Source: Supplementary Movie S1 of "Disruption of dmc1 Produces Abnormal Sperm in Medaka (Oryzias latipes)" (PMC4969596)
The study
The authors used TALENs to delete 11 nucleotides in exon 3 of dmc1 in medaka (Oryzias latipes), a frameshift mutation, and examined the testes and semen of adult homozygous (dmc1-/-) males beside wild type.

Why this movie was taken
It belongs to the sperm vitality test. Semen was diluted in 1% BSA and observed immediately under an Olympus IX51 microscope; software was used to measure swimming speeds, lateral head displacement and beat-cross frequency. The two panels are labelled in the frames: left "WT" (wild type), right "mutant" (taken to be dmc1-/-). No stain or fluorescent marker is mentioned for this test; sperm appear as bright spots on a dark background. The contrast method, magnification, frame interval and total time are not given, and there is no clock or scale bar. It is not stated whether the two samples were diluted equally or whether playback is in real time.

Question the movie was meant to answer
How does the motility of sperm from mutant males compare with that of sperm from wild-type males?

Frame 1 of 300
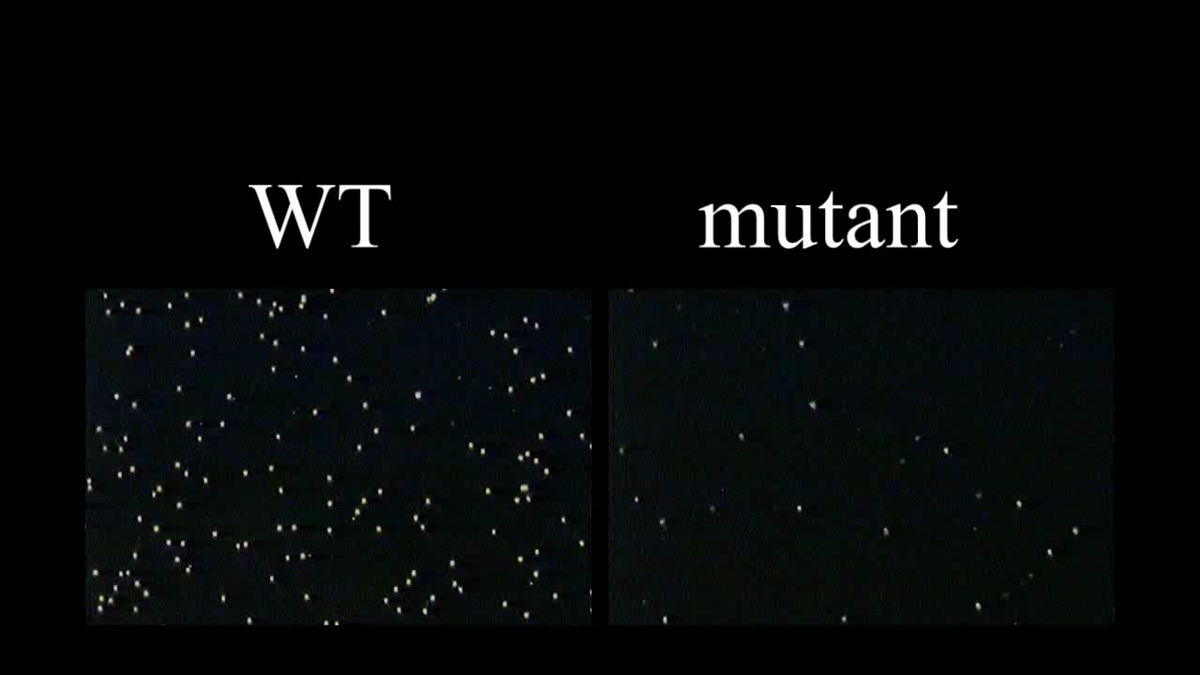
Each bright spot is probably the head of one medaka sperm, a compact haploid nucleus that scatters light. The flagellum that drives it is too thin to resolve here. In fish sperm generally, axonemal dyneins slide microtubule doublets to bend the tail, burning ATP supplied largely by midpiece mitochondria. In externally fertilizing fish, sperm are typically quiescent in the testis and start swimming when dilution changes their ionic and osmotic surroundings, so the semen was observed immediately after mixing with BSA.

Dmc1 acts much earlier, in spermatocytes, where it coats resected DNA breaks and drives strand invasion into the homologous chromosome. Without it, crossovers and chromosome segregation should suffer, and in mice spermatocytes arrest and no sperm form. Dmc1 has no known role in the flagellum, so any swimming defect would probably be indirect, through aneuploid or malformed sperm. The test asks how well whatever sperm the mutant releases can swim.

At the outset, wild-type semen supplies well over a hundred mostly single, dispersed heads, whereas the mutant field holds only about two dozen, several of them faint. That fits reduced sperm output, but unequal dilution could also produce it, and the faint spots may be out-of-focus cells or debris. One frame cannot show which cells are swimming.

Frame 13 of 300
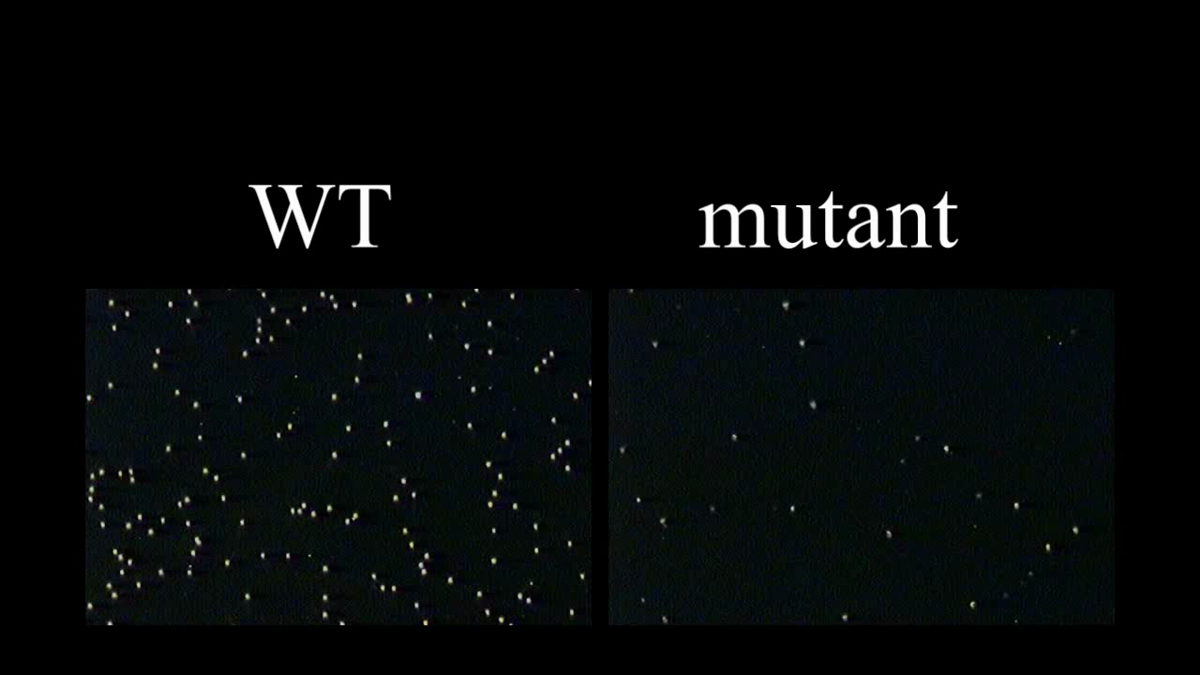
Most wild-type sperm are now swimming: their heads change position repeatedly and neighbours take different headings, which argues for self-propulsion rather than a shared current. Their flagella are probably beating with enough asymmetry along the tail to push each head forward, although no tail or beat is resolved. One bright head stays exactly fixed among the moving ones, so it is probably dead or stuck to the glass, and it shows that the view itself is not shifting. About a dozen other bright wild-type heads hardly advance, most of them inching the same way, so even normal semen contains a few sperm that make little or no thrust. Brief pauses shared by all cells are repeated frames, not sperm stopping.

In the mutant, most heads nearly hold their places. A handful creep in differing directions, covering about a tenth to a quarter of the usual wild-type distance. Their fairly consistent paths suggest weak flagellar thrust, though Brownian jiggling or tethering could contribute. Some mutant sperm therefore may retain a working axoneme, while the still ones may be dead, malformed, adherent or never activated. This interval cannot separate those causes or link them directly to faulty meiosis.

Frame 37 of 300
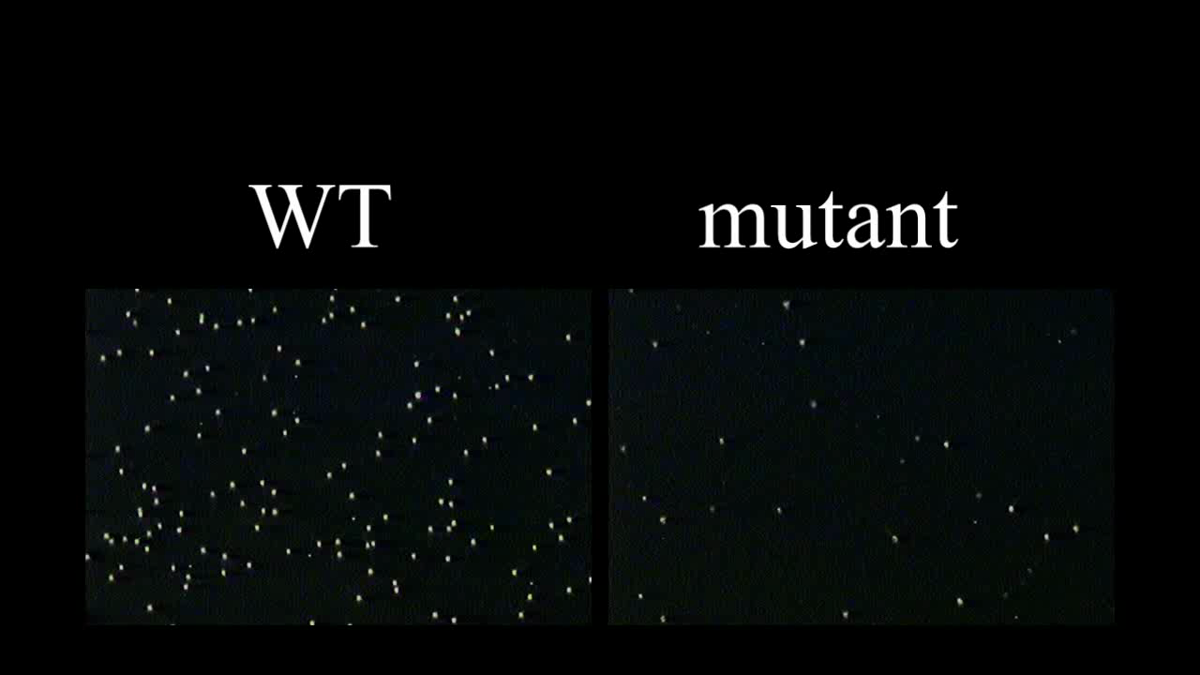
Wild-type sperm keep swimming vigorously, with no sign yet of fading in the pool that powers the axoneme. Most heads that can be followed cross many head-widths on straight or gently curving paths, and some pass close to the stuck cell, which stays put. One sperm instead runs round a tight loop about four head-widths across at nearly the ordinary pace. In sperm generally, an asymmetric tail beat bends the path [PMC5680276], so this cell probably has strong thrust but an unusually lopsided beat.

In the mutant, about seven sperm make net progress, each gaining only about a tenth to a quarter of the usual wild-type distance. Their headings differ, and the clearest movers advance step after step without reversing. This weakens Brownian jiggling and tethering as explanations and favours real but weak propulsion. Their axonemes probably still beat, perhaps with a slower or shallower bend, limited ATP or extra drag from a malformed head; no tail is clear enough to tell.

Most other mutant heads barely move. Several inch together in one direction by under a head-width, so some may be loose cells carried by slow flow. The faintest fixed spots may be debris, since wild-type semen also contains tiny fixed specks, but the bright ones look like immotile sperm.

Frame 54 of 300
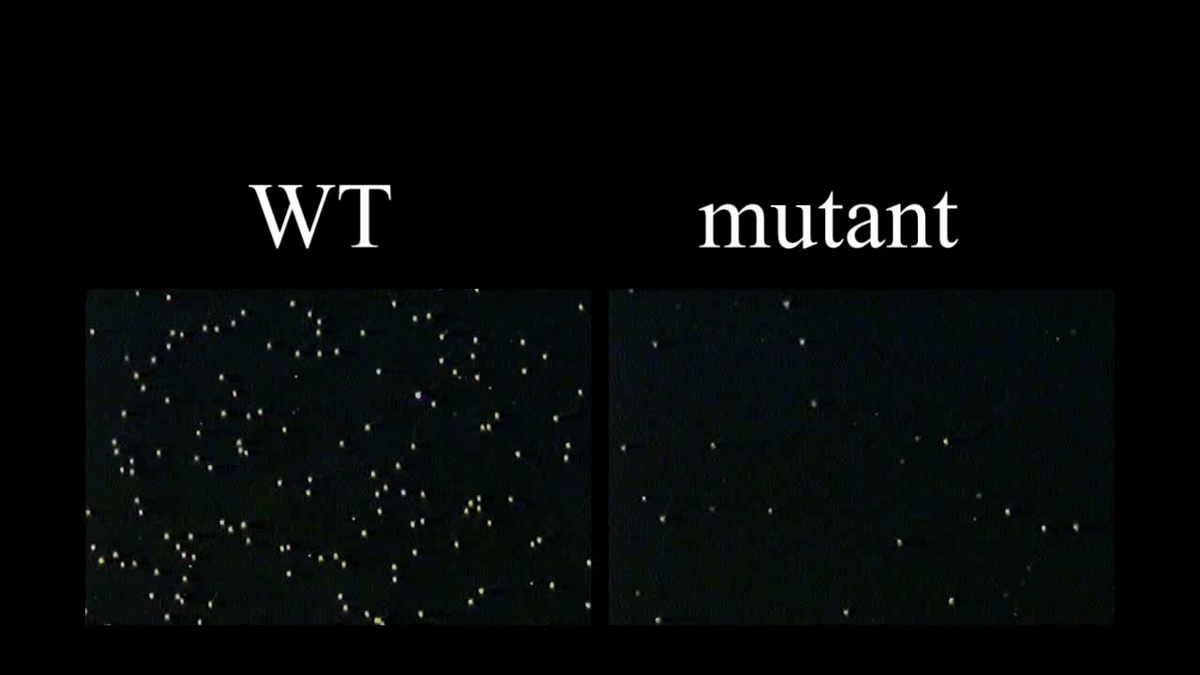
Wild-type sperm are sustaining forward swimming, so their axonemes probably still have enough ATP for regular bending. Three heads I can follow hold nearly straight or gently curved courses, one heading opposite to the other two, which suggests that any asymmetry in their tail beat is small. The looping sperm, by contrast, completes a full turn of its tight circle and keeps going. Normal semen therefore contains strongly asymmetric swimmers too, and a curved path is not in itself a sign of weak thrust.

The mutant sperm remain split into two groups. About seven keep creeping, gaining roughly a tenth to just over a quarter of the usual wild-type distance, while most others nearly hold position and no bright still head clearly starts to swim. The defect therefore seems to combine fewer motile cells with weaker propulsion in those that move, rather than a complete loss of flagellar function.

One caution is that several creepers share a heading. Slow flow could carry unattached sperm past adherent ones, but one creeper moves nearly the opposite way and another crosswise, so drift cannot explain them all.

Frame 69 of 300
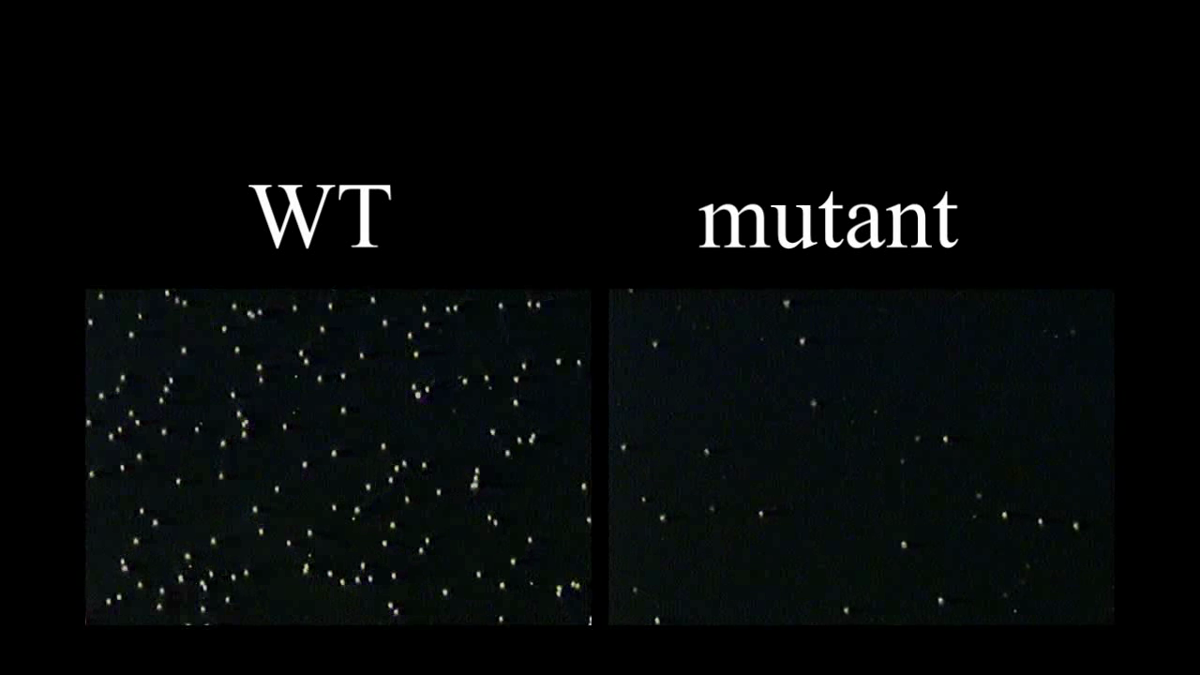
Wild-type sperm are still spending ATP on steady swimming, and they pass one another without sticking. Next to the immotile head, one sperm pulls away on a nearly straight course. Two others converge, apparently cross and separate again, while the stuck cell stays put. At this scale water's viscosity stops a sperm almost as soon as its tail stops, so continued progress implies continued beating. BSA is commonly used to reduce sperm adhesion. If it works equally in both samples, sticking to glass becomes a less likely explanation for so many still mutant heads, though not an excluded one.

In the mutant, about seven heads creep on, gaining roughly an eighth to a third of the usual wild-type distance. They are largely the same heads as before, and no still one clearly activates. Motility therefore looks like a lasting property of each mutant sperm rather than intermittent beating, perhaps reflecting how normally each cell was built after faulty meiosis. That link remains a guess without ploidy or tail structure.

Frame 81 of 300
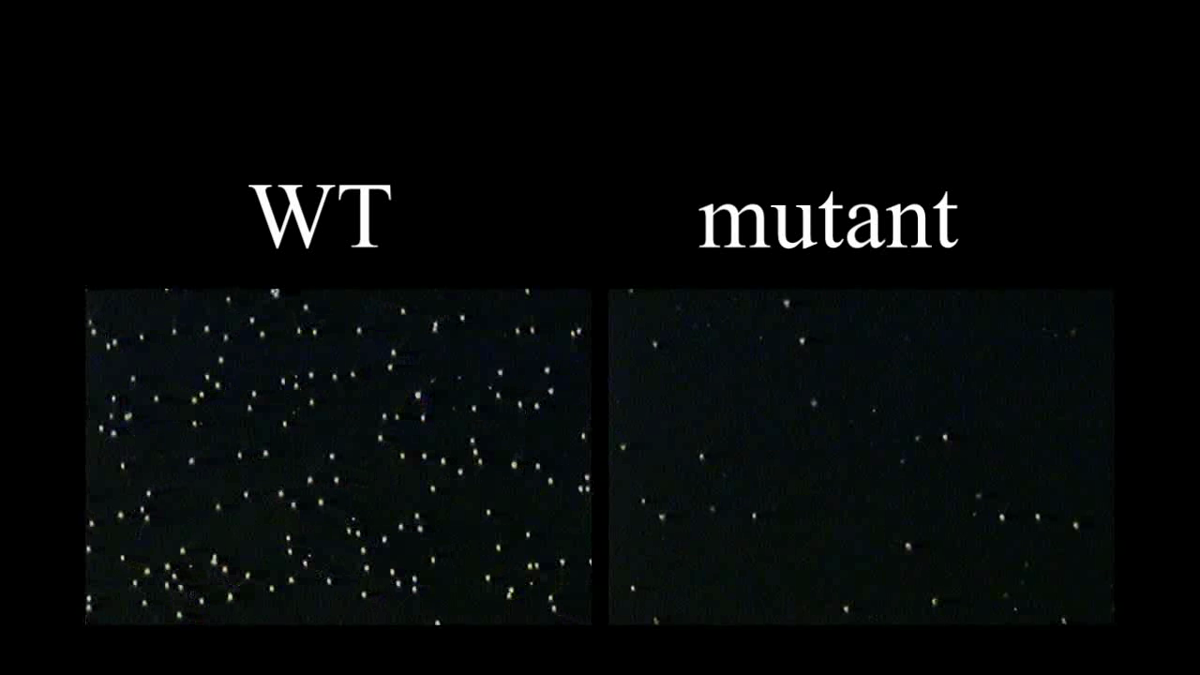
Wild-type sperm still turn axonemal beating into steady progress, and the semen also holds a slow minority. Two heads I can follow keep nearly straight, roughly perpendicular courses and cover similar distances. By contrast, one head scarcely shifts and a neighbour moves only about a fifth as far. Most of the dozen or so slow bright heads edge in one shared direction, so slow flow probably carries sperm that make no useful thrust, rather than each swimming feebly. Death, damage or immaturity could idle an occasional normal sperm.

In the mutant, about six familiar heads continue to creep, the fastest reaching about a quarter of the usual wild-type distance. Unlike the slow wild-type heads they take several different directions, so they do appear to swim. Most others nearly stay put. One additional head has appeared at the field's edge, probably having swum or drifted in. With no mutant sperm reaching ordinary wild-type speed, even the motile cells probably have impaired beating or extra drag, though unresolved tails leave the cause open.

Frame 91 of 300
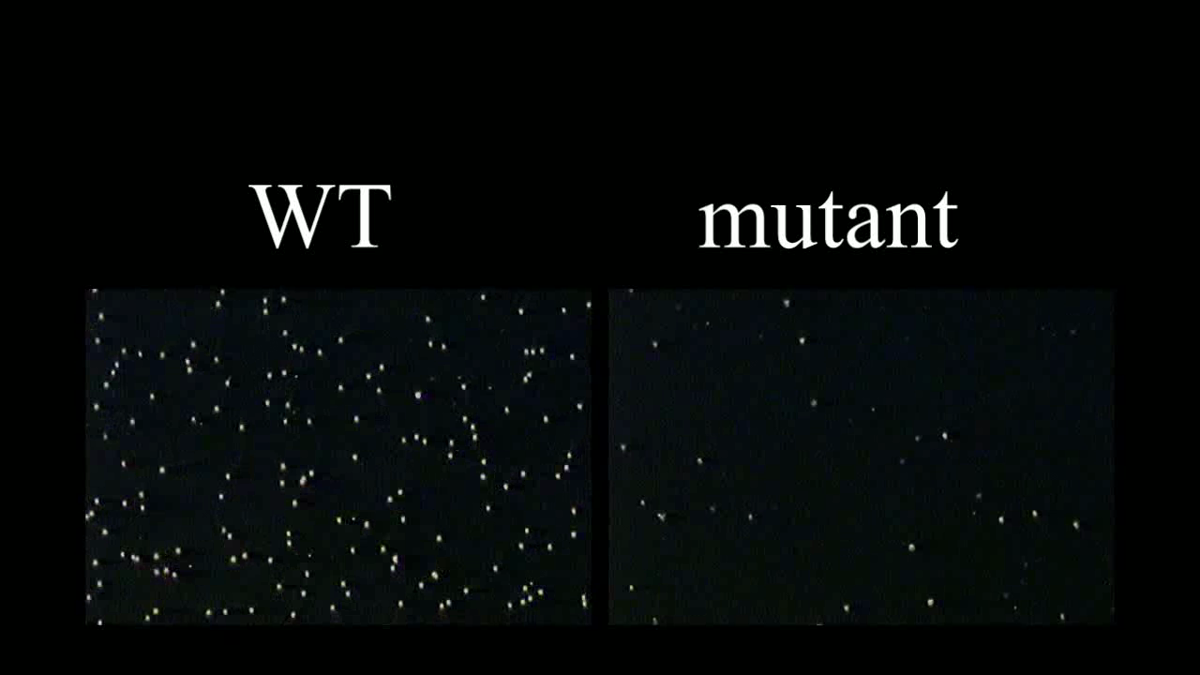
Wild-type sperm swim at broadly similar speeds, with most cells between about two-thirds and one and a third of the typical distance, so their axonemes were probably built and activated much alike. Near the stuck head, two side-by-side sperm leave in nearly opposite directions. A little farther away, three sperm travel in loose file, roughly keeping their spacing. These five cover much the same distance. The opposed pair shows that flow is not carrying them, so the file is probably a chance match of headings, although hydrodynamic coupling at close range is possible.

Mutant sperm still lack that output. About six creepers gain roughly a tenth to a fifth of the wild-type distance, in several directions, including one opposite to others. Most bright heads barely move. The mutant population thus runs from immotile to weakly motile, as expected if sperm are variably defective. Aneuploidy after failed crossing-over could contribute, but heads alone cannot reveal chromosome content or beat shape. Neither sample shows visible fading, so early energy exhaustion is not evident.

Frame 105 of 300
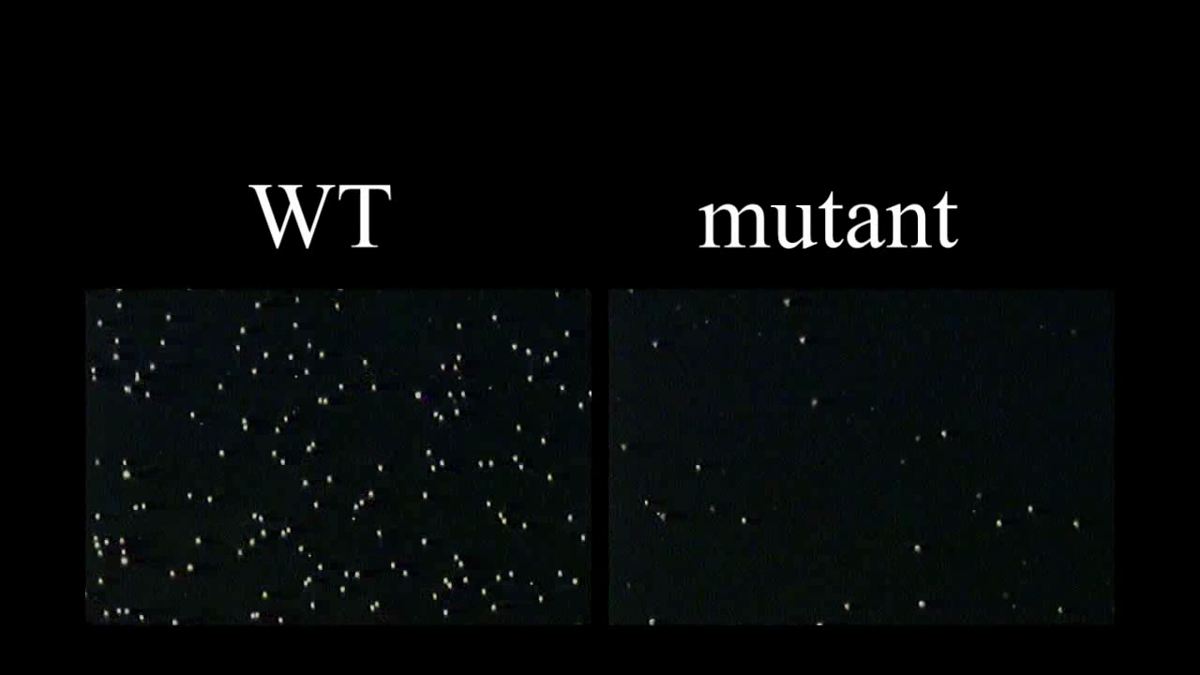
Wild-type sperm hold their courses through close encounters, so their thrust is probably regular and their contacts too brief or weak to trap them. Two sperm travelling side by side meet a third coming crosswise; one of the pair and the newcomer briefly overlap, then all three carry on, having covered similar distances. Another two meet almost head-on, merge and separate, although identical heads make passing hard to tell from rebounding. One of these gains only about two-thirds as much, within the ordinary spread of beat output.

About seven mutant sperm creep on, gaining roughly an eighth to just under a third of the usual wild-type distance. Their headings include opposed and perpendicular ones, which again favours weak self-propulsion over flow. One slow mutant head near the field's edge fades with little displacement, probably leaving the focal plane, and the nearly still heads together inch in one direction by a fraction of a head-width. Some still heads are therefore probably loose in the fluid without effective thrust, pointing to failure in the sperm itself rather than adhesion alone.

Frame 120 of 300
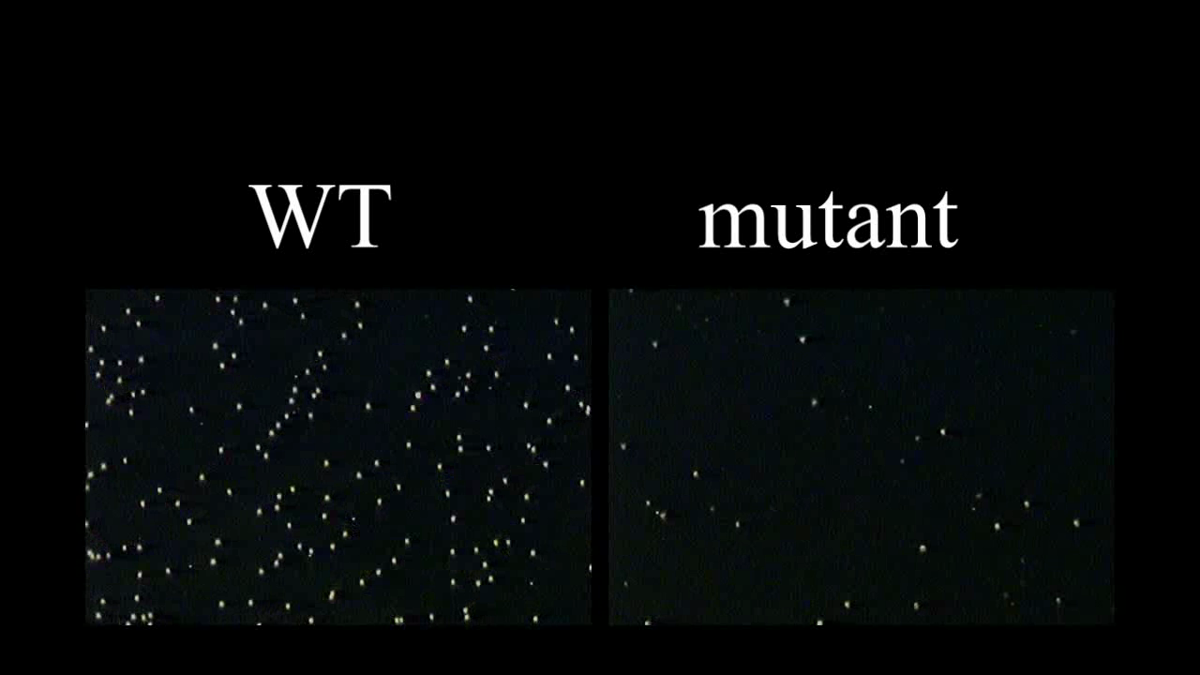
Wild-type sperm steer independently rather than swimming as a cooperative train. A striking oblique row of heads assembles from scattered cells, but its members have different headings, and it includes a nearly still head and a tiny fixed speck, so it is probably a chance alignment of crossing paths. Another sperm passes close beneath the bright stuck head and continues, so near contact with an immobile cell does not trap it, and its flagellum is evidently still delivering thrust.

In the mutant, about seven heads gain only an eighth to a third of the usual wild-type distance. Some move in opposed directions while bright neighbours hardly shift, so weak propulsion still fits better than flow. No still cell visibly starts swimming. One faint mutant spot brightens and dims repeatedly with little displacement, which a change of focus or orientation could produce, so brightness alone says little about attachment. The slight shared shift of most nearly still heads is better evidence that they are loose; adhesion remains possible for those that do not share it.

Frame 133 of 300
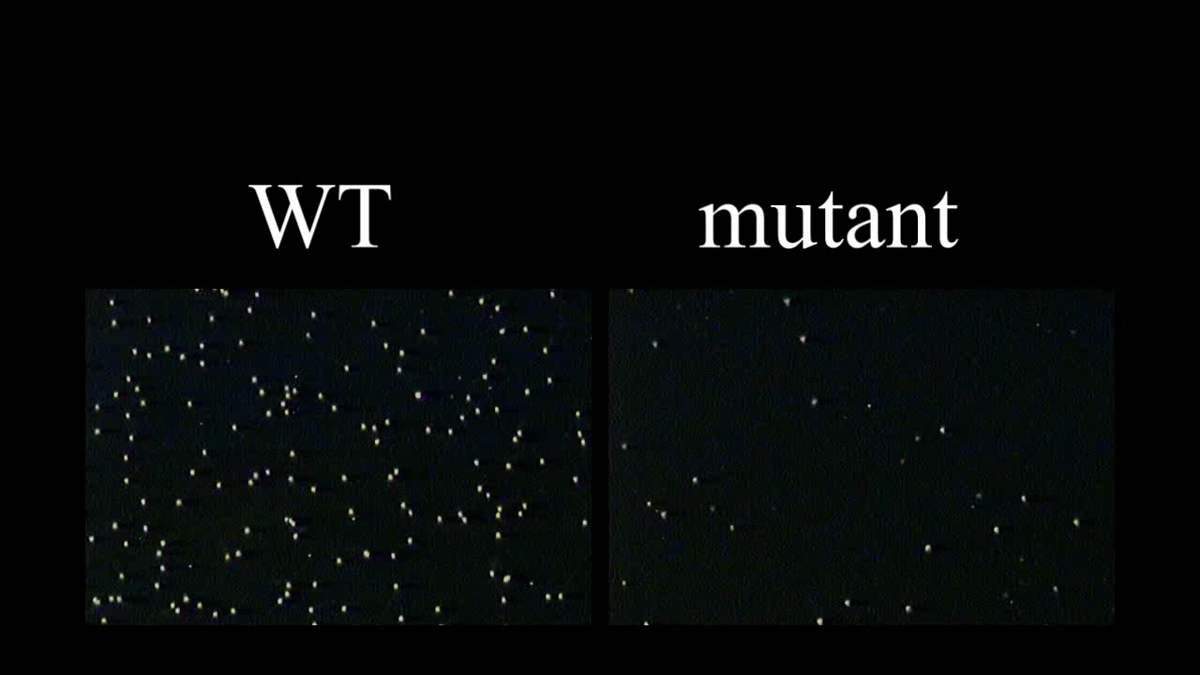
Wild-type sperm keep their flagella working against drag well enough to pass slow neighbours without losing course. Low in the field, one sperm catches up with a nearly still head, overlaps it briefly, then continues along the same heading while the slow cell barely shifts. Because their speeds differ, passing is more convincing here than in the earlier head-on meeting; the two may simply have been at different depths. Near the bright stuck head, another sperm bends smoothly through a shallow arc, consistent with a slightly asymmetric beat. The oblique row has broken up as its members went separate ways, supporting chance alignment. Speeds still vary: one traceable wild-type swimmer covers only about half the distance of the overtaking cell.

In the mutant, about six familiar heads gain roughly a seventh to under a third of that overtaker's distance, two moving in opposed directions. Most others stay fixed. Even the best mutant creeper therefore trails the slower wild-type swimmer, keeping weak thrust or extra drag the likeliest explanations.

